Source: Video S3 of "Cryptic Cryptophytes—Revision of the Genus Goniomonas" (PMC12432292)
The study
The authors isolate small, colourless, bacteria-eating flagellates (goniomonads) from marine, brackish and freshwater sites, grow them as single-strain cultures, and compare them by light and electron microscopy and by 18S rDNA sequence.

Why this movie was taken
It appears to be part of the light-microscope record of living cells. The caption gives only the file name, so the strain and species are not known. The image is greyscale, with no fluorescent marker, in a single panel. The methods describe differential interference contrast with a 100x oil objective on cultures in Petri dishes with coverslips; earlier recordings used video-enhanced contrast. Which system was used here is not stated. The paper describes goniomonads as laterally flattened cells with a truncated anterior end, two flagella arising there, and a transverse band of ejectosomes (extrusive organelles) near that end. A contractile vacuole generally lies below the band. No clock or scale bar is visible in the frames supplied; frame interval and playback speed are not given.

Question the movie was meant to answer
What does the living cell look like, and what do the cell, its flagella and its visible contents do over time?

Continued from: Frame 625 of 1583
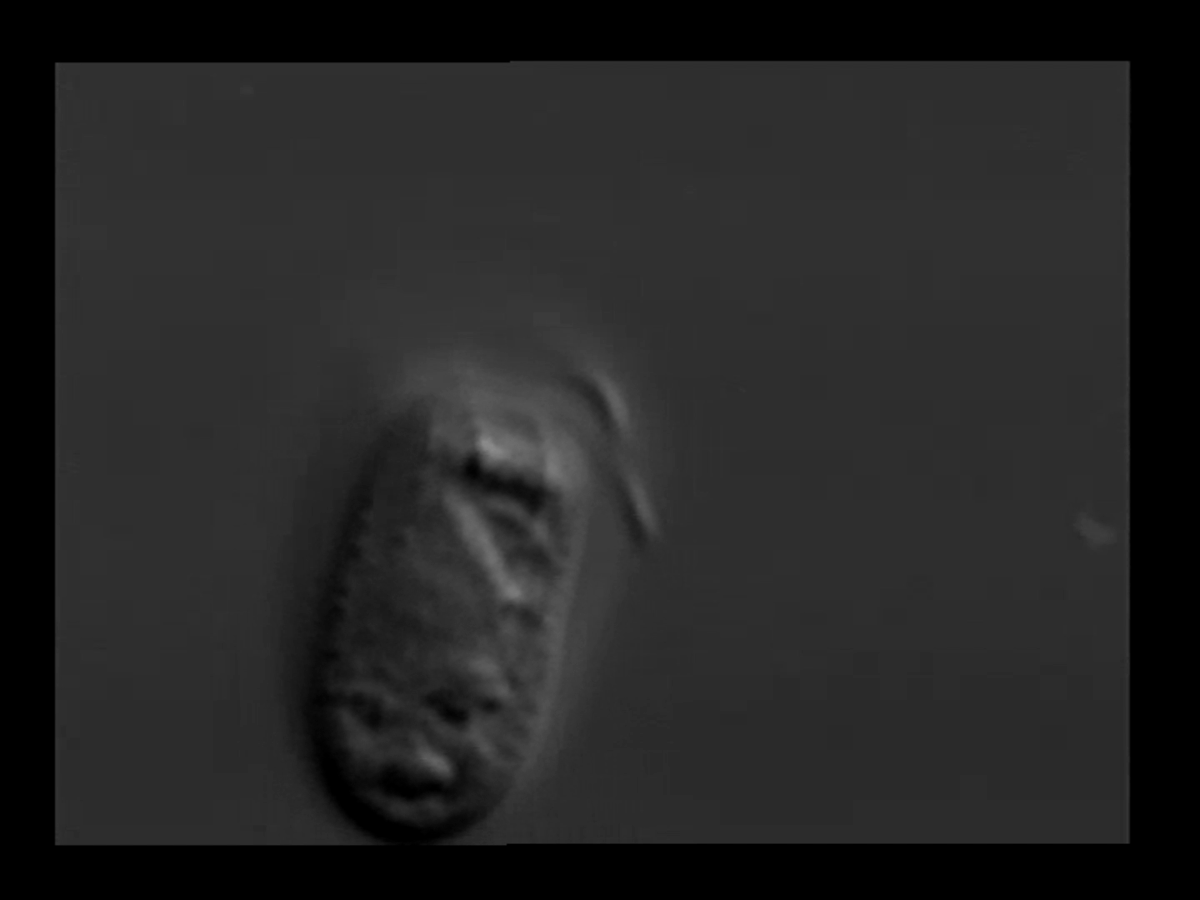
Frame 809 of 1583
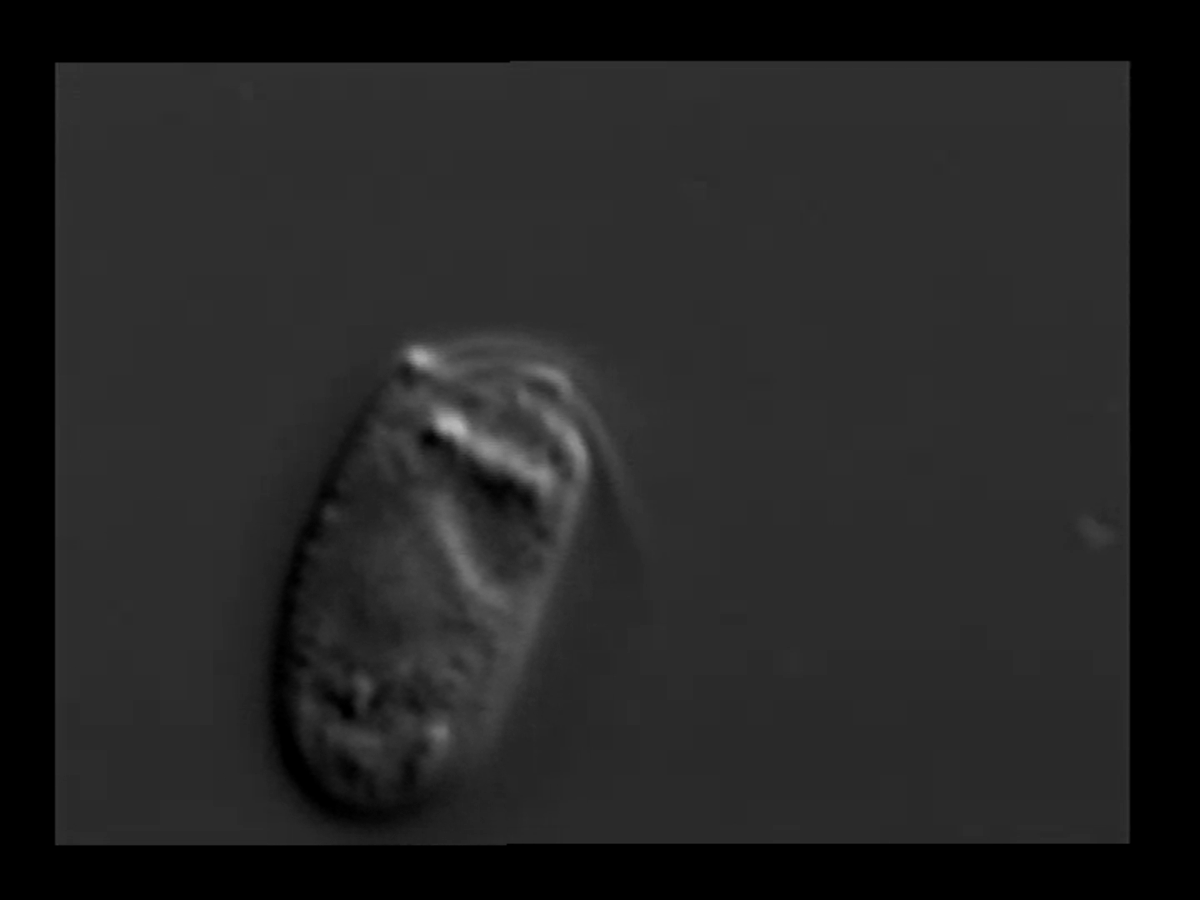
The goniomonad's contractile vacuole is probably refilling again. Small curved profiles crowd the wedge behind the ejectosome band, then give way to a smoother compartment holding one faint rounded profile, as if vesicles were merging. The oblique boundary stays straight for most of this time and bows only near the end, so filling looks slow. This repeats the earlier order of vesicles, smooth wedge and bowed edge, but focus also shifts again. The boundary's persistence through several depths leaves open a fixed structure, such as the wall of a furrow.

Both flagella now probably arise at the projecting corner, where a dense spot marks the likely insertion. Two arcs sweep from it across the truncated end, separate from the rim, which weakens the single-flagellum reading. They hold similar positions, so no beat is measurable.

The faint mid-cell disc reappears, supporting its reading as the nucleus. The ejectosome band remains undischarged, and the posterior food vacuoles change appearance mainly with depth as the cell drifts and turns slightly.

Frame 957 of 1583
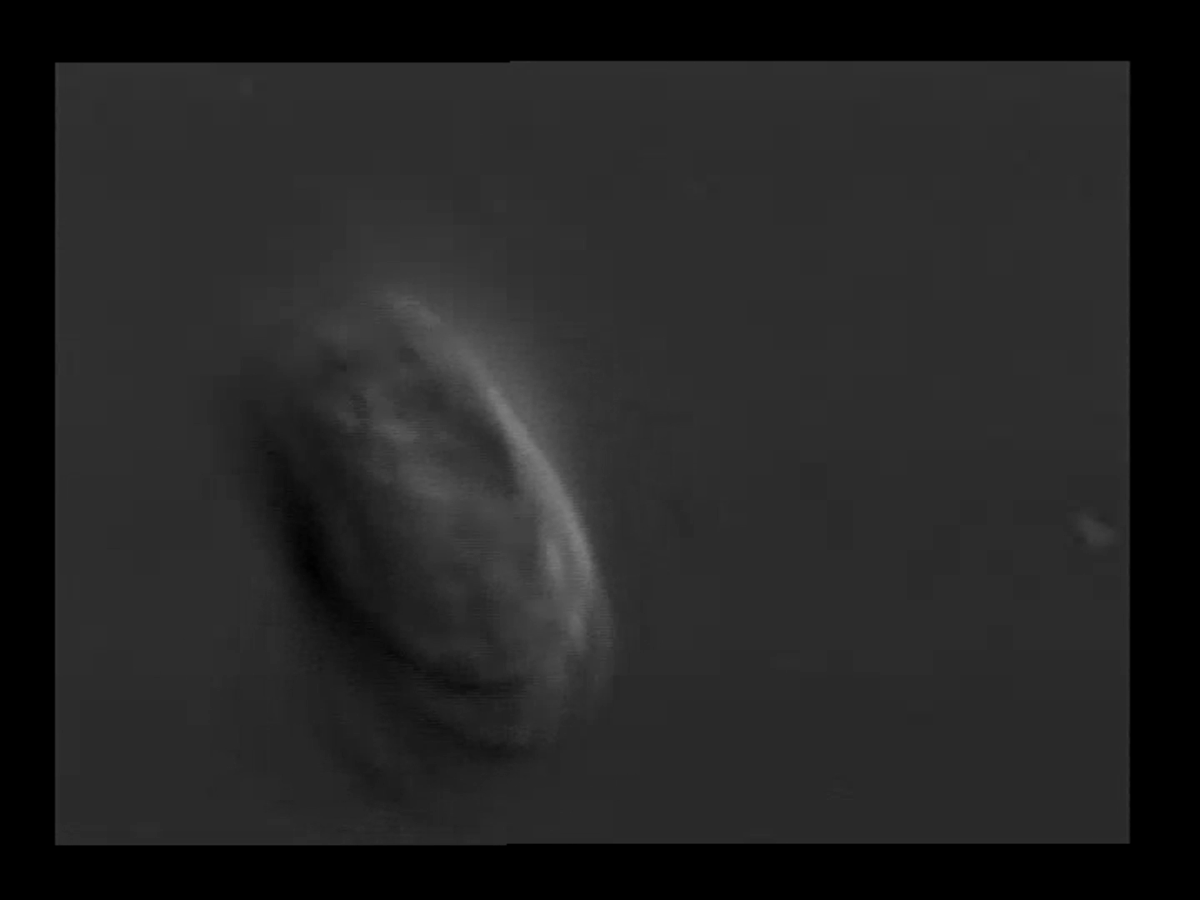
The goniomonad abruptly turns after a long, nearly stationary spell. Just before its body moves, one flagellum swings outward from its held arc; then the anterior end, with its ejectosome band, sweeps over and the long axis passes to the opposite slant within a few frames, the outline smearing into repeated edges. A rotation like this is cell movement, not refocusing or stage drift. The flagellar swing makes flagellar force the likely driver, though recoil from ejectosome discharge, known in other cryptophytes, is possible; the band was intact just before the turn and no ejected threads are visible.

Before this, focus passed to the surface dots, out beyond the cell and back, with little cell movement. The wedge behind the band returned smooth and free of small profiles. Its boundary was at first a thin, slightly kinked line, then bowed rearward around a smooth, rounded compartment just before the turn, so the contractile vacuole has probably refilled. A boundary that straightens and bows with the vacuole is less likely to be only a fixed furrow wall. Parallel flagellar arcs crossed the truncated end, and an angular dense body came into focus among the posterior food vacuoles, probably ingested bacterial material.

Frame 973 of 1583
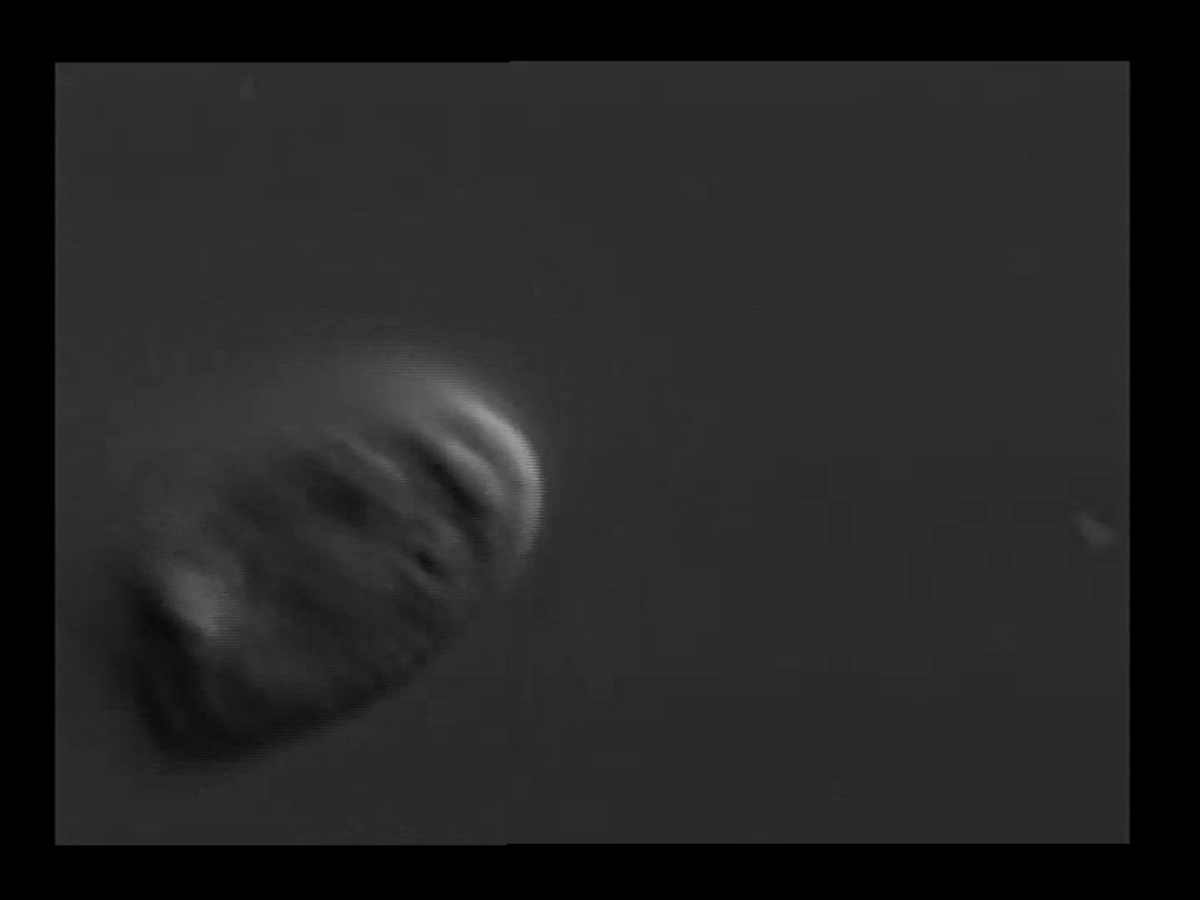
The goniomonad actively reorients in bursts. After a brief hold, its long axis swings on in the same direction through roughly a right angle, then slows as the contents sharpen. A cell this small has almost no momentum in water, so the renewed turning needs sustained force. This favours flagellar drive over a single ejectosome recoil, which the previous note left open, although the flagella are not visible. No ejected threads appear.

The outline broadens and different internal relief comes into view, so the flattened body probably also rolls. A bright ridge, probably the ejectosome band, comes into view beside the blunter, angular end and moves round with it, so that end is probably the truncated anterior. The cell shifts toward this end, and the crosswise ridges near the opposite, rounded end are probably posterior contents such as food vacuoles.

The long axis now slants much as it did before the first turn, but with the ends exchanged: the two bursts add up to most of a half-turn rather than a swing out and back. The vacuole cannot be followed through the motion.

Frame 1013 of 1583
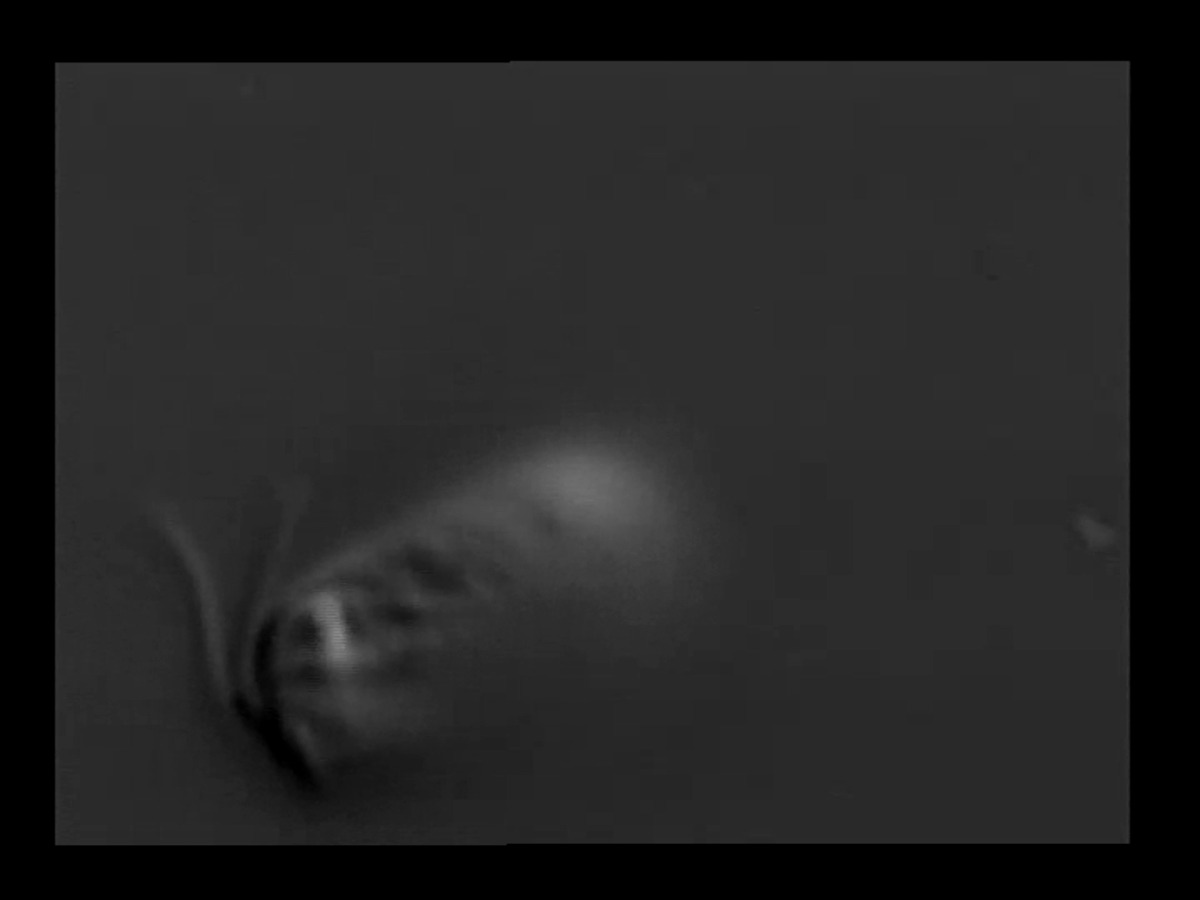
The goniomonad has stopped turning and drifts rear-first, its long axis holding nearly the same slant. Two flagella now show its polarity: they spring from a dense insertion at one corner of the blunt end and diverge, one long and bowed, the other fainter. This confirms that the blunt end is anterior. The short, bright ridge behind it is therefore the ejectosome band, apparently undischarged, and the rounded bodies at the opposite end are posterior contents, probably food vacuoles.

The cell blurs completely and then returns with the same layout while another particle comes into and out of view, so this is refocusing rather than lysis. When the flagella are sharp the rear is blurred, suggesting that the body slopes through depth. The bowed flagellum keeps a similar curve as the cell drifts, so these views do not reveal whether it is still or beating. The vacuole cannot be identified securely at this angle.

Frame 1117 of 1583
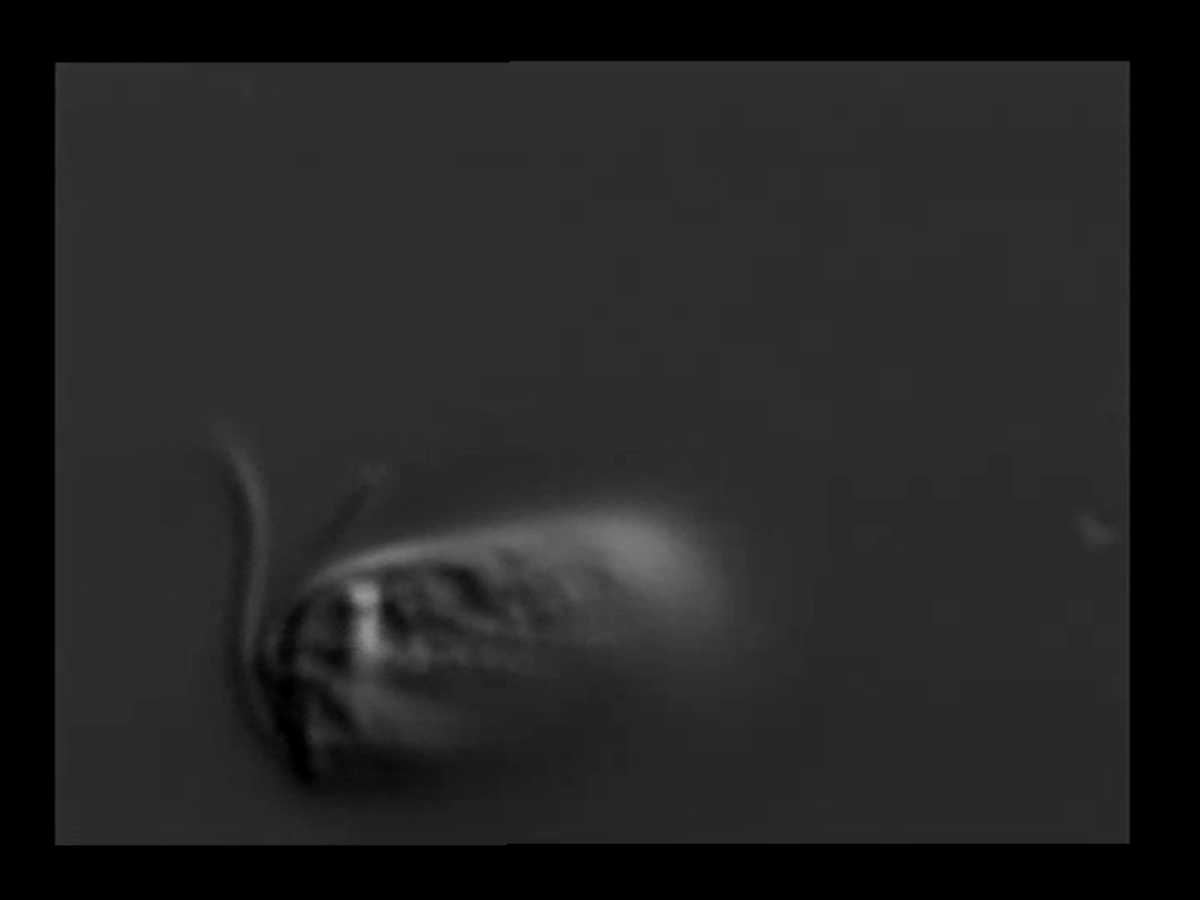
The goniomonad pivots slowly about its anterior end. Its rear swings much farther than the flagellar corner, so this is a gentle turn by the cell, unlike the earlier bursts. Both flagella turn with the body and keep nearly the same curves. The long one is thin and sharp in several views, where rapid beating would probably blur it, so the flagella may be held bent or moving slowly. Local flow could then contribute to the turn.

Focus passing through the sloping body briefly shows its interior: the ejectosome band undischarged behind the truncated end, a large, smooth disc in mid-cell, and dense, rounded food vacuoles at the rear. The disc matches the one seen before the turns, supporting its reading as the nucleus. No rounded contractile vacuole stands out beside the band. Instead a curved edge and then several small profiles lie at its usual site, much as after the earlier collapses, so it may have emptied while the turn and refocusing hid it. Toward the cell face, lengthwise dotted rows reappear, probably the small surface ejectosomes.

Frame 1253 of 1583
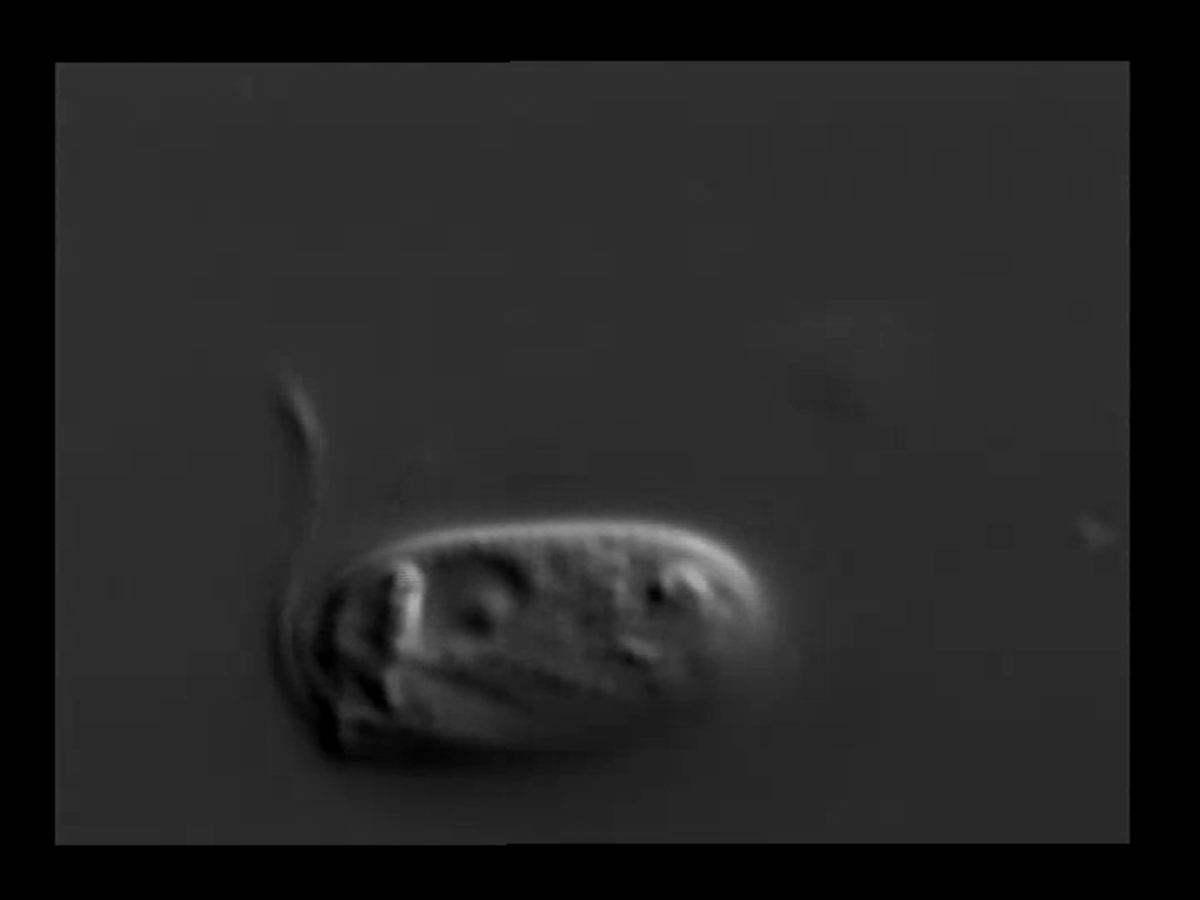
The goniomonad keeps drifting slowly rear-first with little turning, while focus moves deeper into its sloping body and its compartments resolve. The long flagellum travels with the cell in almost the same bend, so it is probably held nearly still or moving only slightly. The second flagellum fades and faintly returns as focus changes, which places it at another depth rather than suggesting it was lost.

The contractile vacuole is probably refilling. Just behind the intact ejectosome band, small profiles give way to a curved, then ring-like profile and finally a larger, smooth compartment with a small central body. Several of these stages appear with the band and the dotted rows in similar focus, so refocusing does not easily explain the order, although a brief blur interrupts it. The central body is probably a vesicle in or over the vacuole. A nucleus with its nucleolus is less likely, because the compartment lies at the vacuole's usual site, apart from the mid-cell disc.

Dense bodies sharpen at the rear, probably food vacuoles with ingested bacteria.

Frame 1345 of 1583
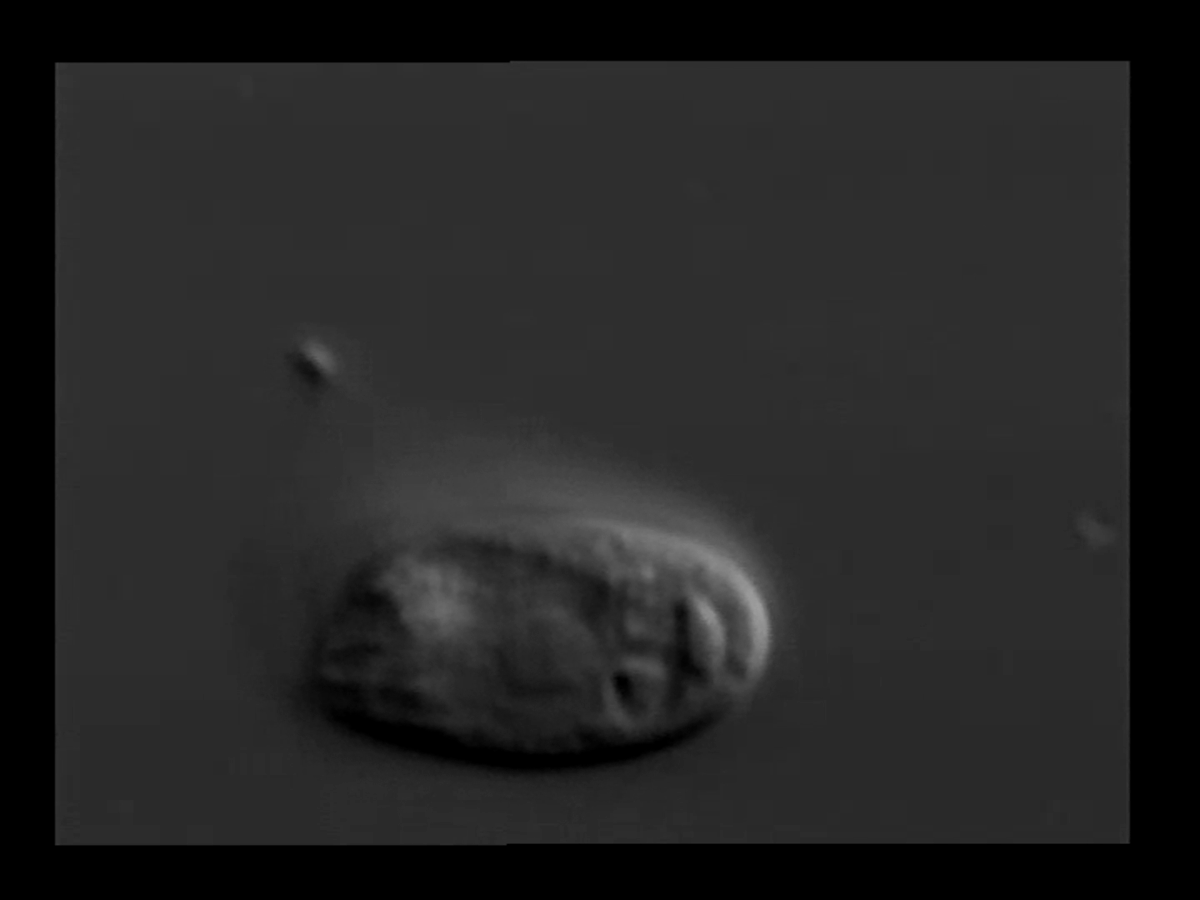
The goniomonad has nearly stopped drifting, and focus continues through its sloping body, separating organelles by depth. The round compartment behind the ejectosome band fades early, and a larger, smooth disc then emerges farther back in mid-cell. Because the two occupy different places and levels, the disc is again the better candidate for the nucleus, and the anterior compartment for the contractile vacuole. Its loss coincides with refocusing and cannot be counted as emptying.

The band first separates into granules and then blurs into a diffuse patch, with no expelled threads visible. At the rear, a rod-like body gives way to a round vacuole around a dense inclusion and a large oval body beside the cell end. These are probably food vacuoles at different depths, not new feeding or digestion seen in progress.

The long flagellum is seen as a short stretch and then a small spot, as expected if the plane cuts across a filament rising obliquely. It also moves: the stretch jumps toward the cell, back out, and in again within a few frames while the cell contents stay in unchanged focus. The jumps span nearly a tenth of the cell length with pauses between them, so the flagellum flicks intermittently rather than beating steadily.

